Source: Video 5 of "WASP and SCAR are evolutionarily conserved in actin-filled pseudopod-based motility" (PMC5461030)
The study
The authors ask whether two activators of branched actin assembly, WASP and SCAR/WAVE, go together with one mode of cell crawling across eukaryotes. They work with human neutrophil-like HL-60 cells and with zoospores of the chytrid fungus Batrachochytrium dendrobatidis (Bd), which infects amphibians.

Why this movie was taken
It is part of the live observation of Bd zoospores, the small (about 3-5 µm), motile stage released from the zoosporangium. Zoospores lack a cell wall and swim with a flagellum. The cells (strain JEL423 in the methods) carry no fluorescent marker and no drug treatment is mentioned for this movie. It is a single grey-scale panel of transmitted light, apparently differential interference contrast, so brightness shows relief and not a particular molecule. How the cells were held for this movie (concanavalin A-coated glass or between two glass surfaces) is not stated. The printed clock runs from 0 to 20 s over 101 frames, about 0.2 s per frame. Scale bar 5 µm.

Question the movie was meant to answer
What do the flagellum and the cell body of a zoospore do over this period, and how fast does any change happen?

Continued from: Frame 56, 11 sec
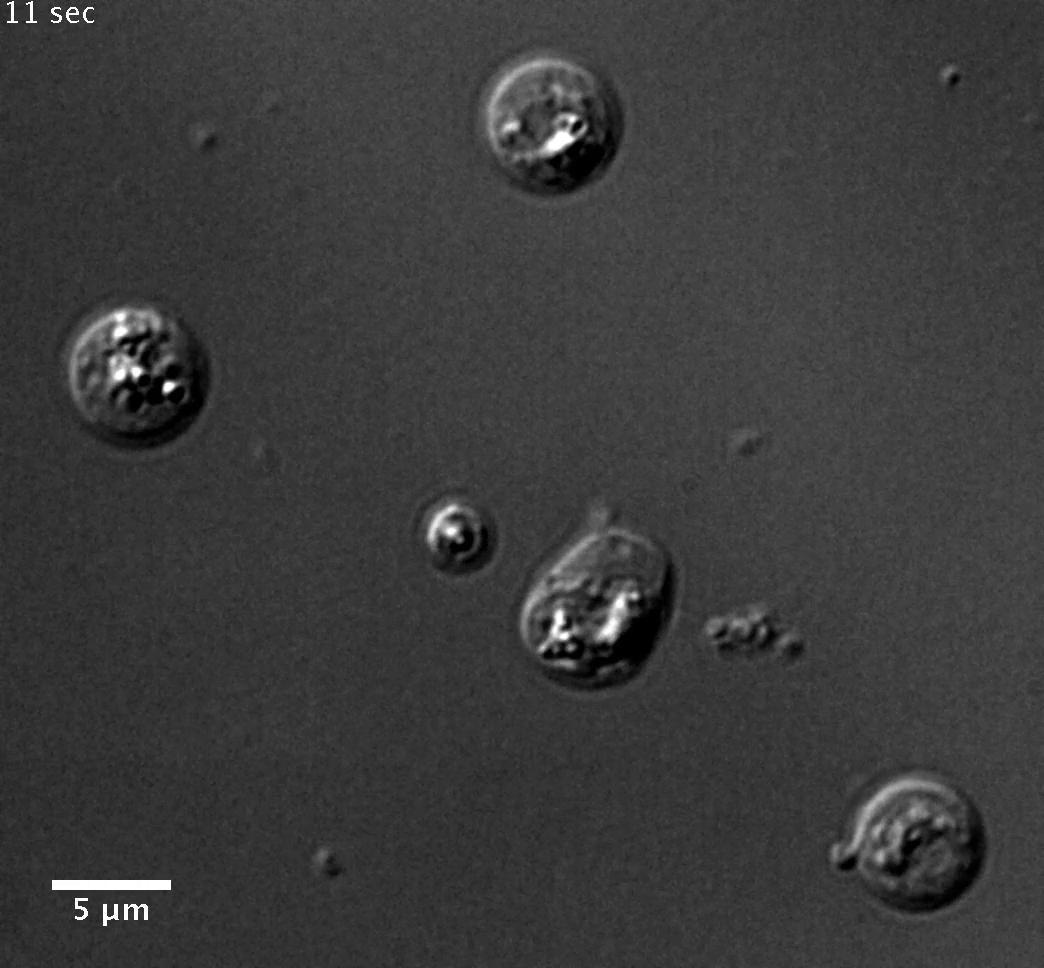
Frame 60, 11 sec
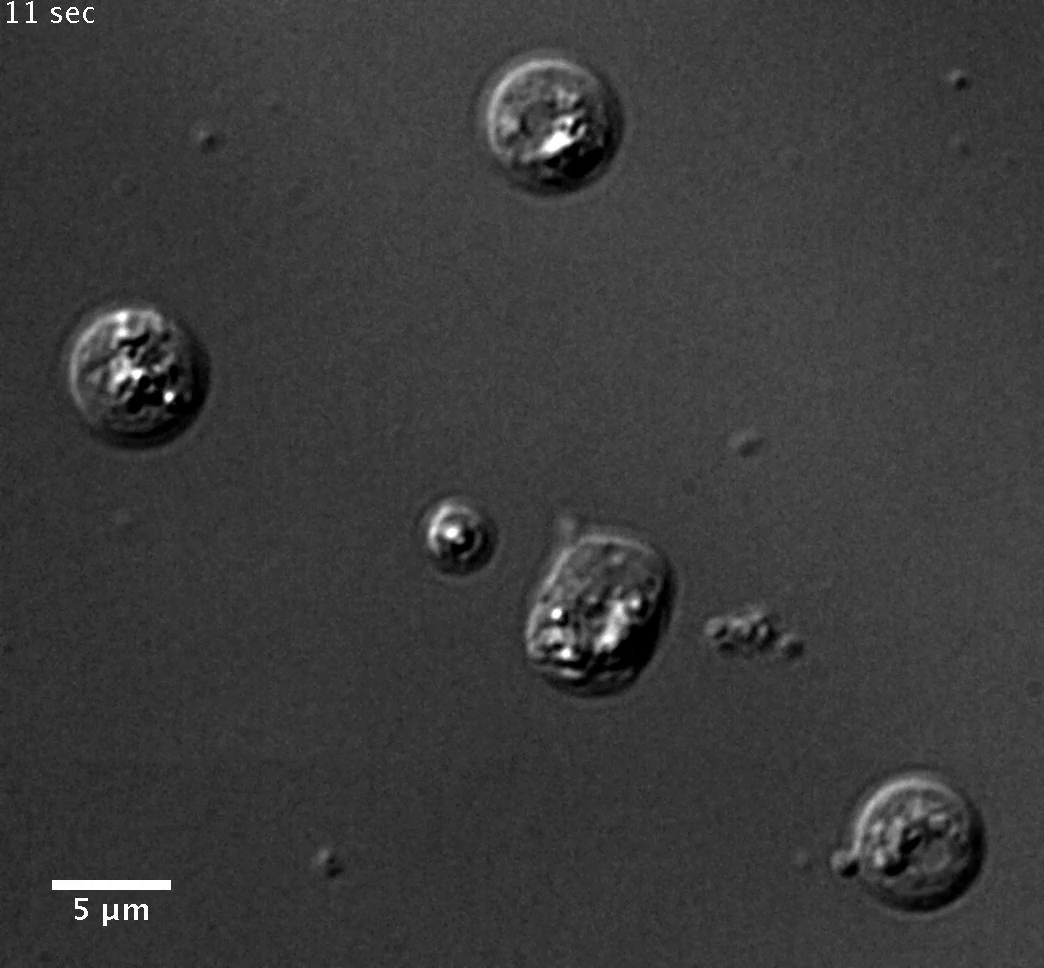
The zoospore's interior is still turning although no flagellum can be traced outside. The small knob travels about 1.4 µm around the cell edge in 0.8 s, slowing from roughly 3 µm/s to 1 µm/s or less, and stays about 1 µm tall. The large granule masses hardly move with it, and only the smaller granules beside the near flank rearrange. The whole cell is therefore not simply rolling; the cortex, or something beneath it, is moving past much of the cytoplasm. A withdrawn axoneme still sliding round under the membrane would fit best, with the knob perhaps pushed out by part of it. A cortical contraction carrying a bleb along could also do this.

The body changes from egg-shaped to boxier: the edge beside the knob flattens, and a corner forms at the far end of the adjoining flank. The wall-less cortex is thus still being strained, although nothing is left to pull in from outside. The neighbours keep their outlines, so this is specific to the retracting cell.

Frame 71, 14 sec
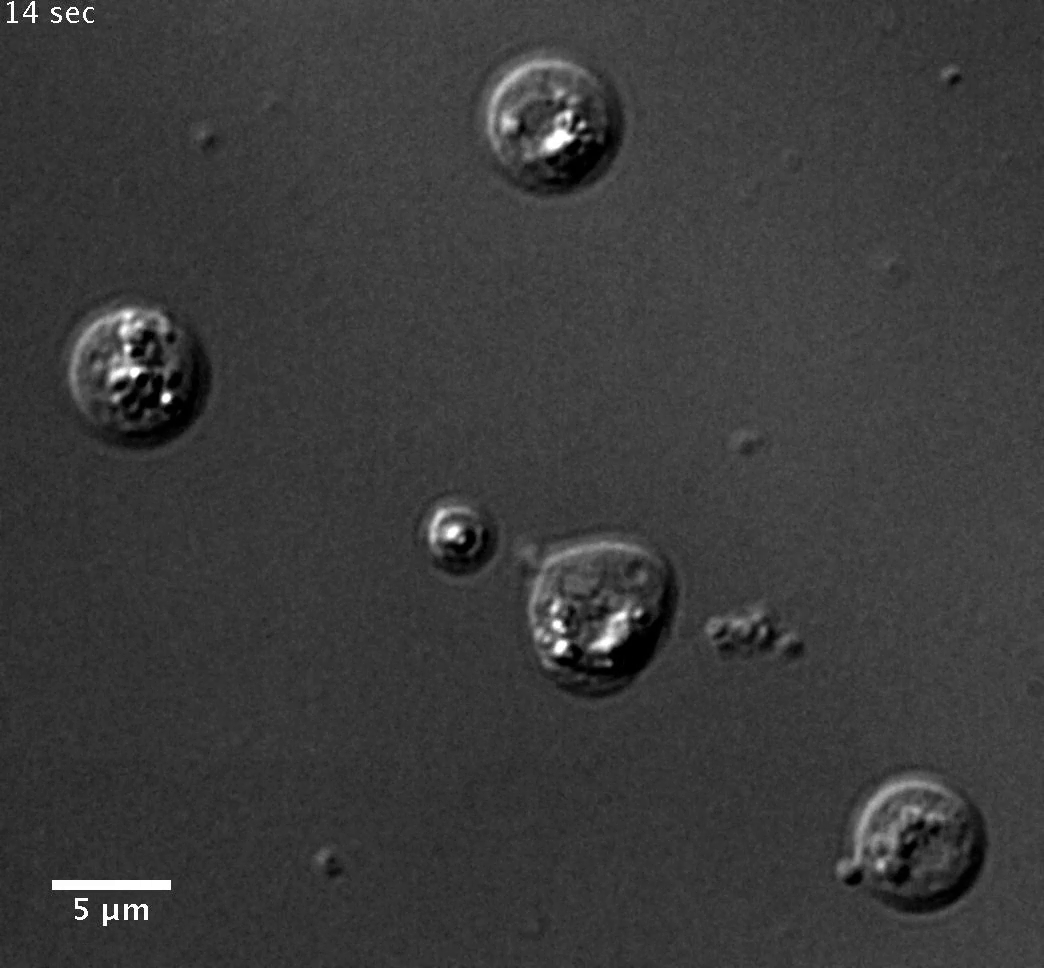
The zoospore's internal turning is winding down, though its cortex is not yet relaxed. The knob moves about another 2 µm around the edge, in the same rotational sense as the flagellar stub did, covering roughly half of that at 1-1.5 µm/s in the first 0.8 s and then slowing to about 0.5 µm/s or less. A withdrawn axoneme coming to rest as it packs against the cortex would slow this way; a fading cortical contraction would too, and no axoneme can be resolved.

The flank with the earlier corner rounds out, while the edge on the knob's other side stays broad and shallow, leaving a shield-shaped body about 6-7 µm across. So strain has eased on one side but persists near the knob. Granules beside the rounded flank regroup, whereas the largest mass stays put, again arguing against the whole cell rolling. The granule-poor region stays at the knob's end. No flagellum re-emerges and no pseudopod forms; the knob only becomes fainter and broader, perhaps partly through focus.

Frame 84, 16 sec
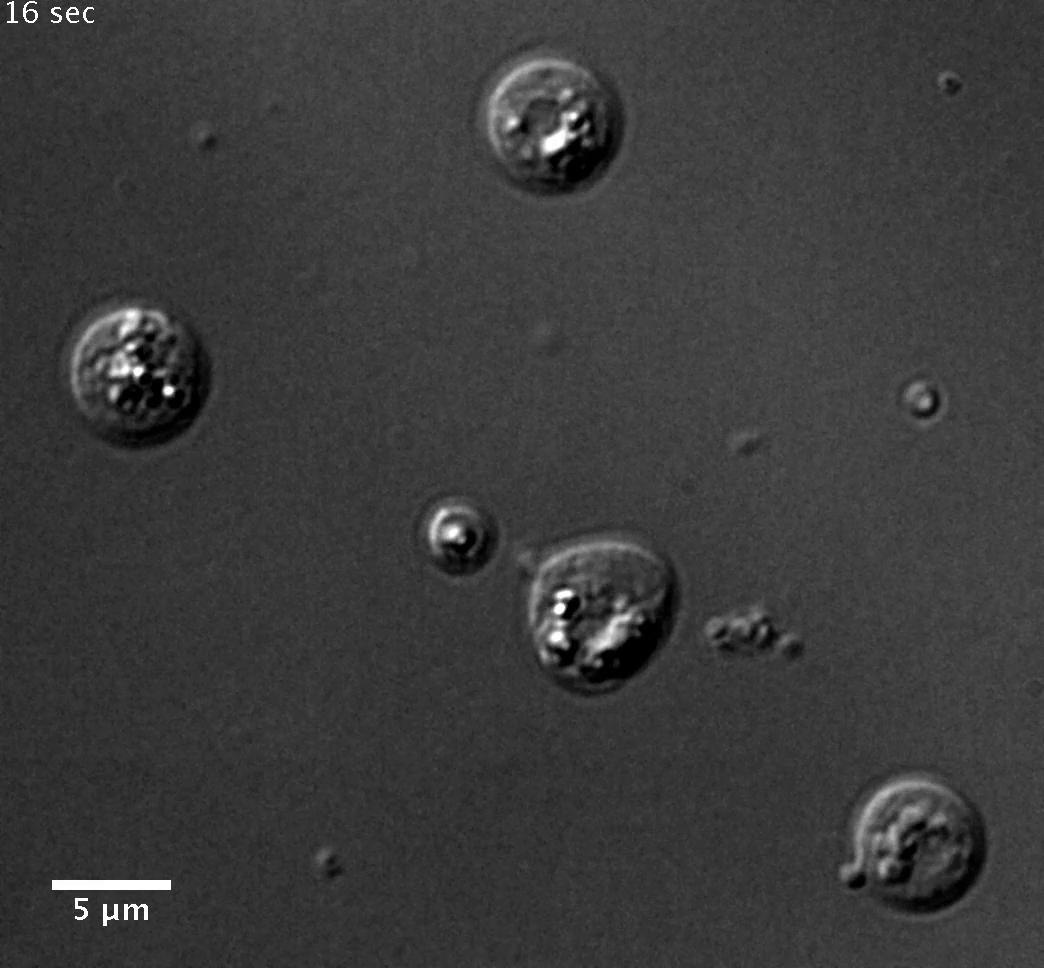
The zoospore's internal turning has essentially stopped. The knob shifts no more than about 0.3 µm in roughly 2.5 s, against 1-2 µm/s earlier, and becomes a little fainter, though focus may contribute. Fluid still carries a particle past at about 4 µm/s, yet the cell does not move, so it remains attached or confined.

The body keeps its shield shape, with a broad shallow edge beside the knob, instead of rounding up. With the driving motion over, surface tension alone should tend to round a wall-less cell, so something probably holds this shape: a stiff axoneme bent under the cortex, or sustained cortical contraction. Neither can be seen.

Small granules on the flank below the knob regroup and shift by about 0.5 µm toward the granule-poor zone, while the largest mass keeps its place and only tilts slightly, against the sense in which the knob moved. This is a local rearrangement and not a turn of the whole contents, but a neighbour's relief also fluctuates, so focus may account for part of it. No flagellum re-emerges and no pseudopod forms.

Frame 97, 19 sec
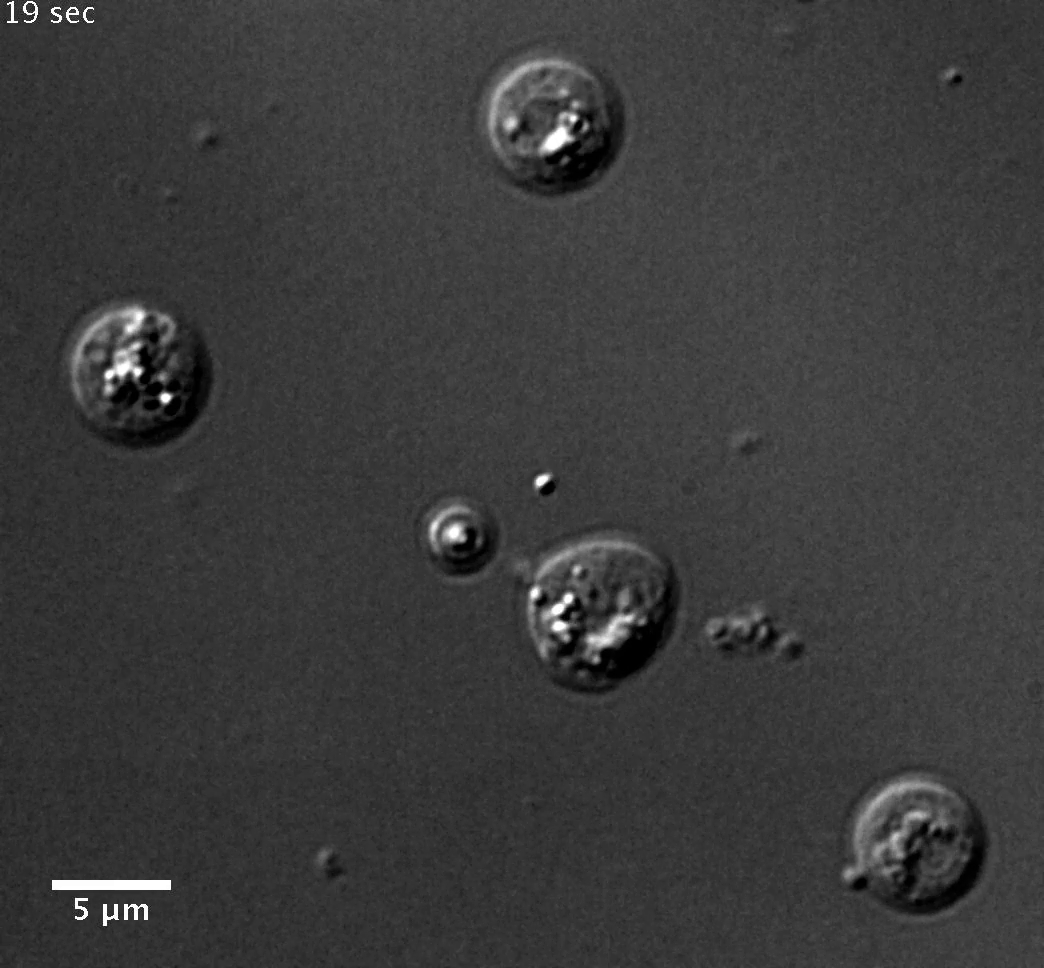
The zoospore's cytoplasm is now redistributing inside a body that has stopped changing shape. Small granules that were clustered on the flank below the knob spread out over about 2.5 s: one appears about 1 µm farther into the granule-poor zone, and another comes to lie against the cortex near the knob. If these came from the cluster, their net speed was roughly 0.4-0.5 µm/s. The spread builds up over successive moments, so focus alone is a poor explanation. Remixing of contents displaced by the retracted axoneme is likely, by thermal motion, residual flow or motor transport. The largest mass barely moves, perhaps because it is bulky or tethered.

The shield-shaped outline persists and the faint knob shifts only about 0.3-0.4 µm, so whatever holds the cortex out of round outlasts the turning. No flagellum re-emerges and no pseudopod forms. Cell wall formation cannot be judged without a chitin marker.

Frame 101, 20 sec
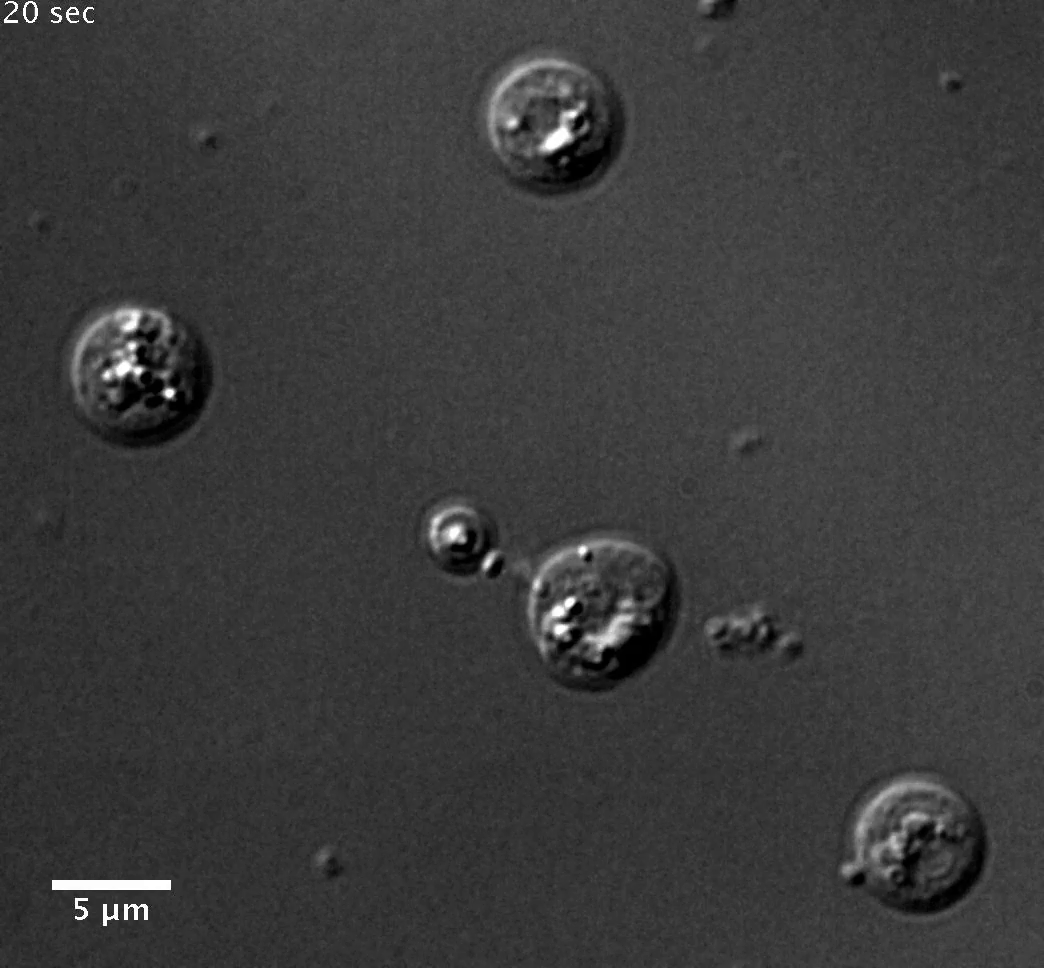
The zoospore ends the movie with its flagellum inside and its cytoplasm still mixing, in an outline that barely changes over this last second. A small granule in the granule-poor zone drops out of view for about 0.2 s, returns at nearly the same place, then appears about 0.7 µm closer to the cortex within the last 0.2 s, roughly 3.5 µm/s if it is the same granule. Brownian motion or a brief motor-driven run could produce such a jump, but a granule that blinks out is moving through the focal plane, so another one entering focus is just as possible. The largest mass stays put, so the contents do not circulate as one.

The knob and shield shape persist, consistent with a stored axoneme bracing the cortex. A faint arc inside the granule-poor end might be part of it, but also a vacuole or membrane fold; Bd zoospores are known to have contractile vacuoles (PMC12818911). Over 20 s, the flagellum was still for about 8 s, withdrew in roughly 2 s, and left several seconds of internal turning. Neither crawling nor completed encystment is shown.

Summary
A zoospore swims with one posterior flagellum and must give it up before it encysts. This cell was not beating when the movie began and held about 16 µm of flagellum still for just over 8 s. The flagellum then moved abruptly and most of it disappeared within about half a second, at up to roughly 35 µm/s; the last few micrometres entered at 2-3 µm/s. By about 11 s none could be traced outside, and no shed piece was seen. The axoneme therefore probably entered largely intact, although it was never resolved inside. That fits another chytrid, Rhizoclosmatium, in which the retracted axoneme lies coiled in the body and is then degraded (PMC12659703).

The wall-less body became teardrop-shaped, then pointed, around 9 s. A cortical point, later a knob, moved about 80 degrees around the edge between 9 and 14 s, while the largest granule mass shifted by only about 1 µm and tilted slightly the other way. Small granules kept spreading to 20 s, when the outline near the knob was slightly rounder than at 14 s, so strain probably eased in part. Crawling and wall formation were not seen.

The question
The flagellum stays still, then is withdrawn in roughly 2 s, with most length lost in the first 0.5 s. The body stays in place but deforms within fractions of a second, turns internally for several seconds and settles by about 14-16 s. The movie answers the behaviour and timing clearly for this one cell: 0 and 6 s show the extended flagellum, 9 s the deformed body with a short remnant, and 14 and 20 s the cell without a visible flagellum. It answers only partly how the flagellum enters, because the axoneme, motors and actin are unlabelled. Peak speed is uncertain, because the tip may have left focus.

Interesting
First, the cortex moves past the main granule mass during and after withdrawal. A rotating axoneme could be wound beneath the membrane: 16 µm nearly fits one turn around a 6 µm cell. However, the flagellar base moved only about 60 degrees, or 3.5 µm of edge, while about 11 µm vanished, so turning alone did not reel it in unless it was partly out of plane; the axoneme must probably also slide in. Confidence is moderate. Live tubulin and membrane labels would test this; actin or myosin inhibitors and microtubule drugs could separate the driving forces.

Second, a knob remains after retraction, and a neighbour without a visible flagellum carries a similar one that also shifts by about 1 µm. It could be a bleb, an axoneme-supported bulge or attached debris, so a mark of recent retraction is only a low-confidence guess. Membrane and tubulin labels, with many cells followed before and after retraction, would test it.

Third, a stationary flagellum preceded withdrawal, but idleness alone does not predict it: in Video 4 of the same paper a crawling zoospore trails a sharply visible flagellum for about five minutes without retracting it. Video 3 includes a cell that crawls with no visible flagellum, so losing the flagellum need not mean immediate encystment. What triggered withdrawal here, adhesion or another cue, is unknown. High-speed imaging from swimming onward, on adhesive and non-adhesive surfaces with calcium reporters, could help.

